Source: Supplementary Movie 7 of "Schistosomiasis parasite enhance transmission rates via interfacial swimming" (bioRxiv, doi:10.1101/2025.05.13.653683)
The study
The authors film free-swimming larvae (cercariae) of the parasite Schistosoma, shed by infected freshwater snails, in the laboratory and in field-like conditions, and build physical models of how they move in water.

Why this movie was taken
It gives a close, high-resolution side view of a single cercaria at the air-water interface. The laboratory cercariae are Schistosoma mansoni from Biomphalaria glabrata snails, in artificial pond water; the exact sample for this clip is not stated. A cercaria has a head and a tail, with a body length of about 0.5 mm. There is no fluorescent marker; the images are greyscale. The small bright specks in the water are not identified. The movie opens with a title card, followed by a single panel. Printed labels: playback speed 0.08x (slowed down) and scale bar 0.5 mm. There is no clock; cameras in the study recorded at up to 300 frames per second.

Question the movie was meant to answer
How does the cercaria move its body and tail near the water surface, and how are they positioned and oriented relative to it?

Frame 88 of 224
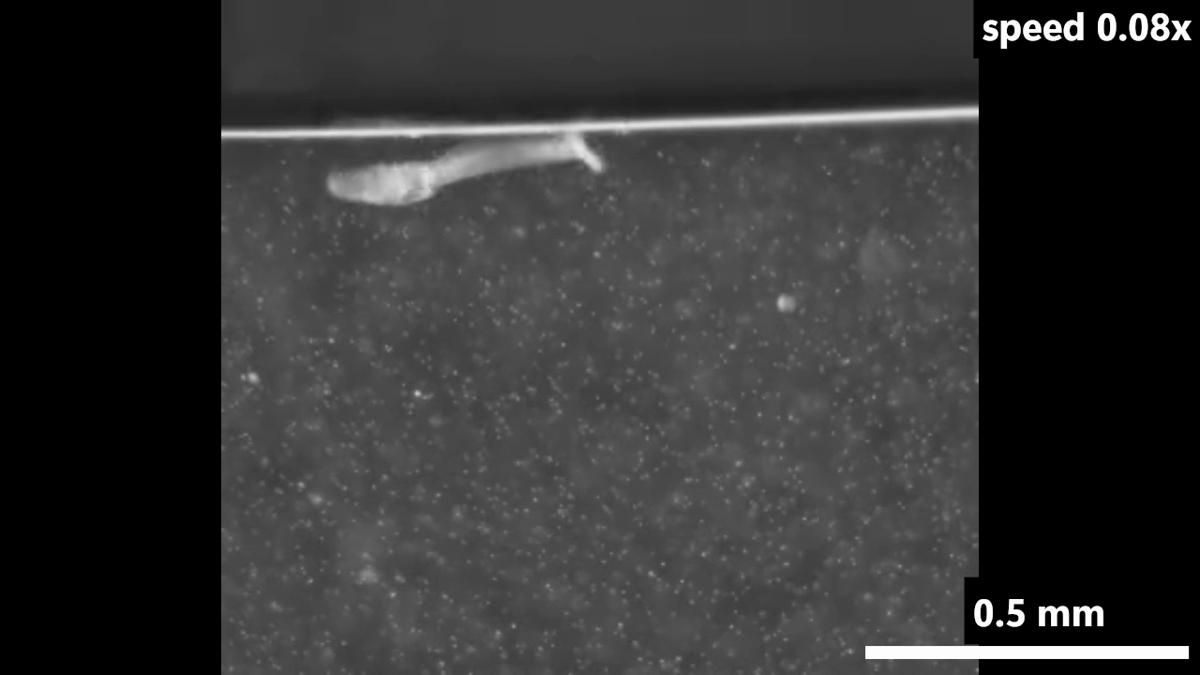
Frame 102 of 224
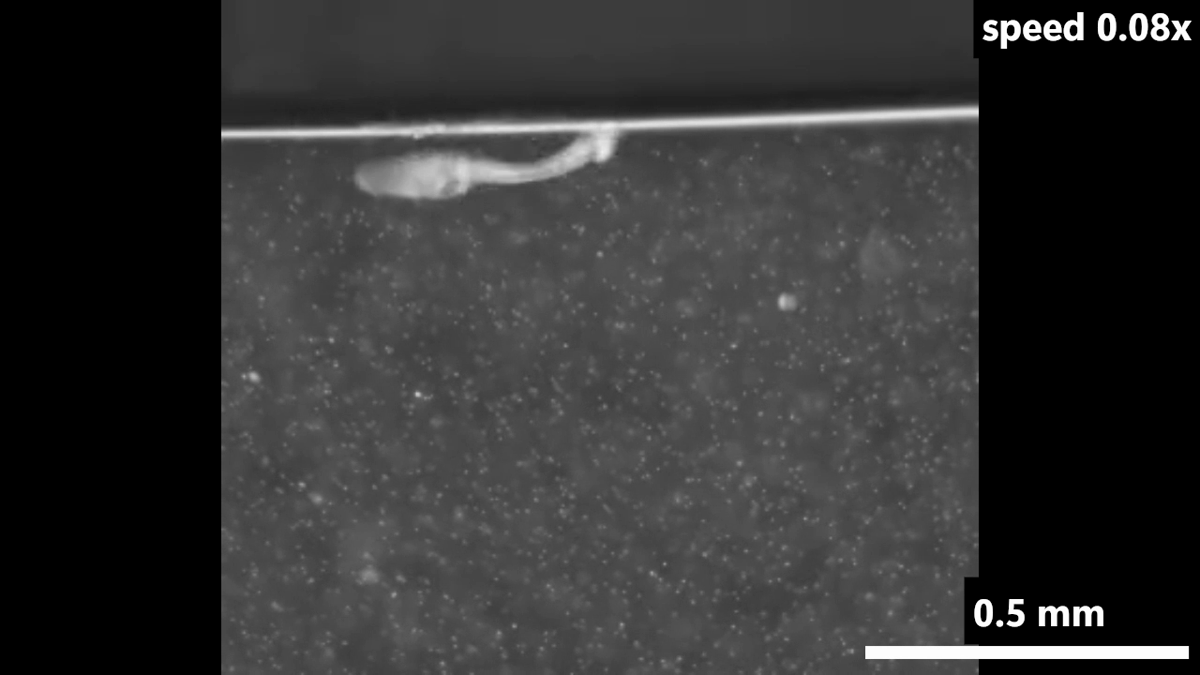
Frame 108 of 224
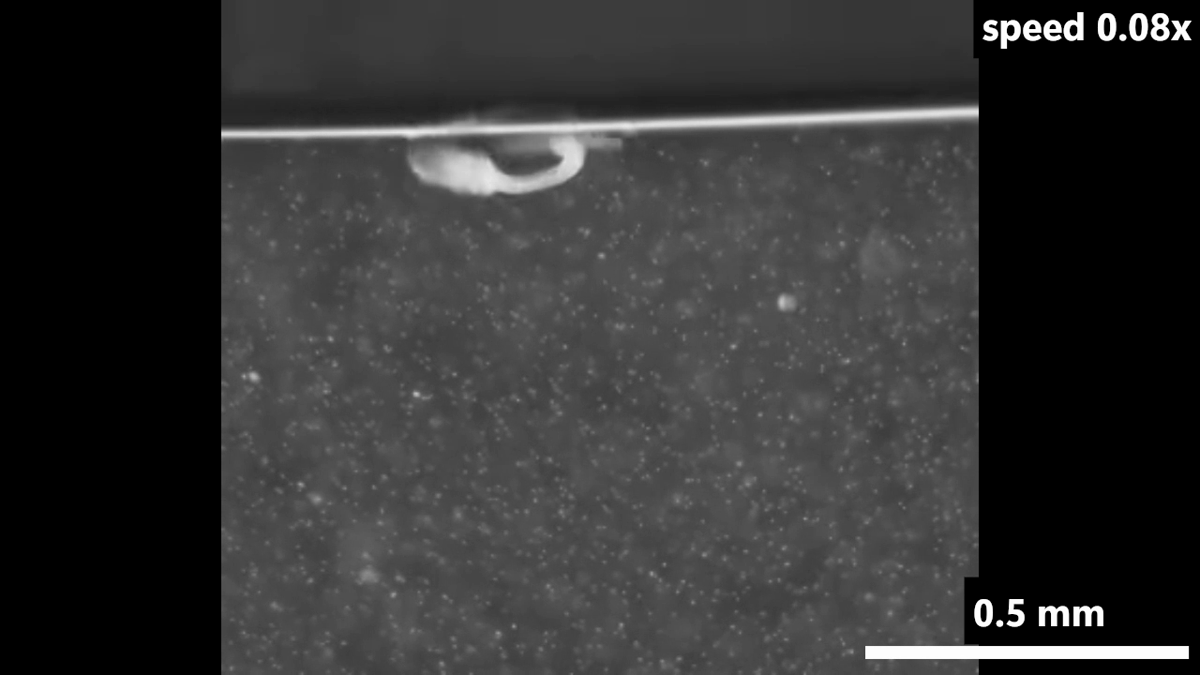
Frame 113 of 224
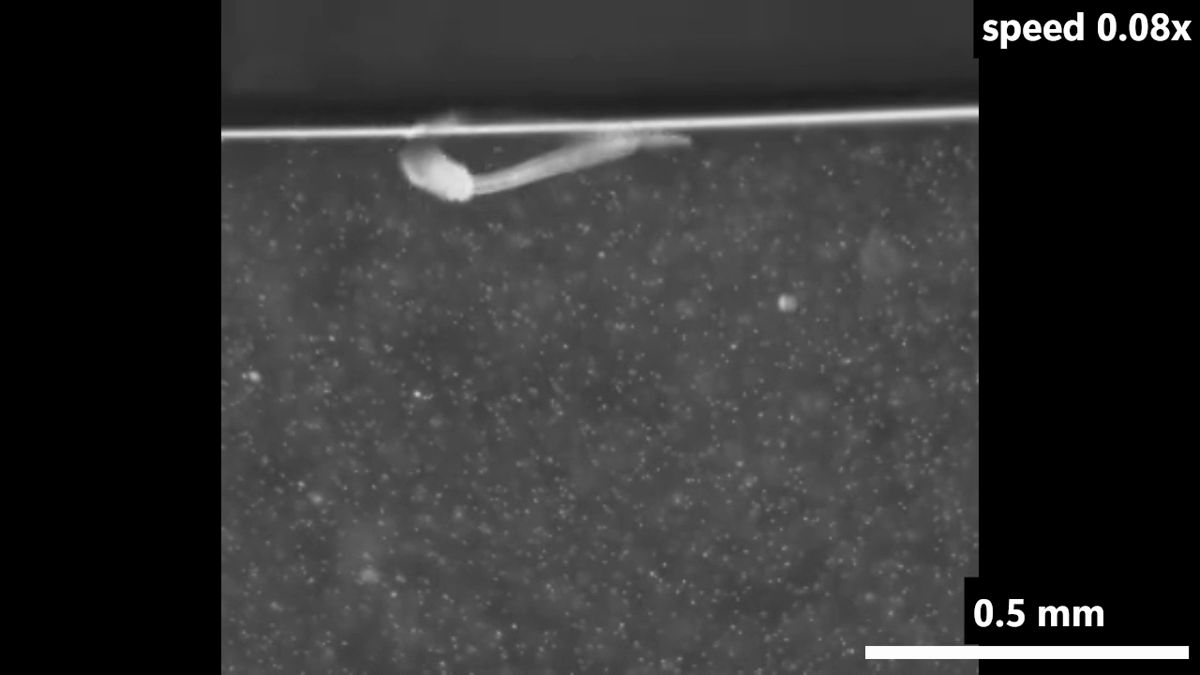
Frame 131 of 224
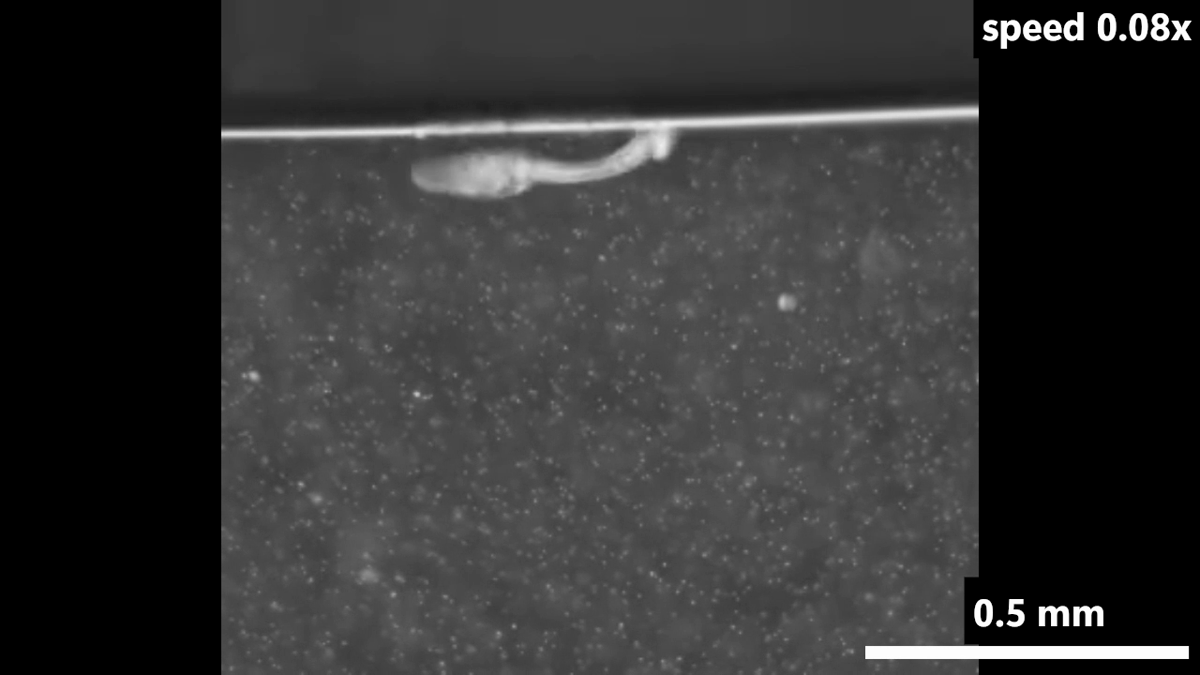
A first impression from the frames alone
The two half-strokes are not mirror images: one hooks toward the surface, the other seems to bend sideways, perhaps because the interface blocks it. Seen: one half-stroke makes a sharp in-plane hook toward the interface (77, 108, 137, 166, 192, 221). The other never gives the mirror-image downward hook. The stem is instead foreshortened, with a sharp far segment over a broad dim base (96, 122, 153, 179-180, 208-211). A fixed planar beat, even one tilted to the camera, should give roughly mirror-image projections. Inference: with the tail end kept near the interface, bending the other way would bow the stem up into the surface. Frame 88 shows a slight upward arch before the stem foreshortens in 90-96, so the stem may be deflected sideways, roughly parallel to the surface. The beat would then be three-dimensional because of the interface. Alternatives are body roll between half-strokes or a beat that is always non-planar.

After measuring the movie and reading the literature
Larva's tail beats sideways beneath the water surface
From the side, the two half-strokes of one parasite larva swimming under the water surface look very different, but a top view of another surface-swimming recording shows equal left and right tail bends, so most of the difference probably comes from watching a sideways beat nearly edge-on.

Two tests that would settle the cause could not be run: simultaneous side and top views of one larva, and a resolved view of the beat in open water. What follows rests on one larva from the side and one recording from above.

A schistosome larva swims tail-first beneath the water surface. From the side, one half of each stroke looks like a clean hook toward the surface; the other looks like a fuzzy stub crossed by a bright bar. The first reader suggested that the surface blocks the second bend and pushes it sideways.

The unequal pictures are real: in 5 of 5 cycles the hook phase has a thin, sharp tail (20-21 px) and the opposite phase a thick, soft one (33-36 px). The beat runs at 13.1 Hz, as the paper reports.

The reading needs correcting. The bright 'far segment' is probably the tail fork: 0.157 mm in one frame, near the 0.179 mm fork span seen from above. Stem and fork exchange focus, as a tail swinging toward and away from the camera would make them do.

The top-view movie shows full C-bends to left and right in alternation, with areas of +0.137 (18 half-strokes) and -0.138 (20), ratio 1.01. If this larva beats alike, which is inferred, both half-strokes are mainly parallel to the surface and the side camera sees them nearly edge-on. The first reader was right that the second bend is sideways, but the hook is mainly sideways too. Figure 4C and 4D print both views.

One measurement goes against pure viewing geometry. A flat, symmetric, fixed-plane beat must enclose equal and opposite projected areas, whatever the camera angle. In 5 of 5 cycles it does not: the hook corresponds to a plane 17-21 deg open, the other half-stroke to -0.2 to -4.5 deg, with blurred-silhouette limits of -11.8 to +6.1. So a rocking of about 5-21 deg per beat probably remains. Roll, an intrinsically non-planar stroke, or surface limitation could cause it; none is tested. A fixed 20 deg tilt would bring the stem about 31 px up into a 34 px gap, so contact would be marginal: the surface idea is neither shown nor excluded.

The paper says that surface swimmers lack the axial spiral rotation of bulk swimmers; in the passages read it does not analyse the beat plane. Roll and wobble have been separated properly in sperm (PMC8249298). Verdict: mostly viewing geometry, already visible in the paper's own figure, with a small unexplained inequality in one larva.

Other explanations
1) Interface blocks the opposite bend and deflects it sideways (first reader). FOR: the opposite bend is sideways; its plane lies flatter than the hook's in 5 of 5 cycles; a fixed 20 deg tilt would bow up about 23 px plus about 8 px stem radius into a gap of about 34 px, so contact would be marginal. AGAINST: the hook is mainly sideways too; 23+8 px would still fit; bends are equal from above (38 half-strokes). As main cause of the unequal look 0.05; as cause of or contributor to the residual 0.25.
2) Within-beat body roll (wobble). FOR: unequal areas (5 of 5 cycles); pitch swings from +21 to -9 deg. AGAINST: no roll marker; a tilted planar beat gives some pitch swing too. As contributor to the residual 0.4.
3) Intrinsically non-planar beat, in bulk water too: not testable here; 0.25.
4) No real residual above 5 deg: the blurred silhouette allows -11.8 deg, and an attachment point and true area are assumed; 0.25.
5) Unequal bend amplitude in this larva. Similar projected fold (72 versus 80 px, one cycle by hand) and top-view ratio 1.01 argue against, but depth is not measured; below 0.1.
6) Duplicate frames or compression: excluded, 5 of 5 cycles in independent frames.
Rivals 1-3 can act together.

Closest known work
Nearest opened: the source preprint 10.1101/2025.05.13.653683 (Figs 4 and S7, passages), which prints both views without beat-plane analysis. Next: PMC8249298 (matched passages opened): sperm near a boundary, separating planar from non-planar beats and continuous roll from oscillatory wobble by 3-D reconstruction; different organism and far better data. PMC4890892 (passages opened): electrical activity in tails of swimming marine cercariae; no beat plane. PMC3794946 (search opening only, not opened): ciliates trapped at the water-air interface. The S. mansoni T-swimmer paper (source reference 23) was not returned by the searches, so whether it already reports beat planarity is unknown. Left as new: only the unequal signed bend area in one larva.

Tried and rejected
A full side-view centreline is not recoverable, since fork, interface and defocused stem merge; replaced by thickness, edge gradient and depth, hand polygons with 4 px jitter (sd 2.5-3.5 deg) and semi-automatic polygons in 5 cycles (for frames 165, 166 and 180 it gives 18.6, 18.3 and -0.2 deg against 19.7, 20.6 and -2.9 by hand). A few frames used in a check may be near-duplicates of neighbours, so cycles, not frames, are the count. Top-view skeletons failed quality control in 77 of 297 frames and were dropped. Two early crops missed the animal. Movies 1, 2, 3 and 6 too coarse; movie 5 refused (limit); movies 4 and 9-11 not seen.

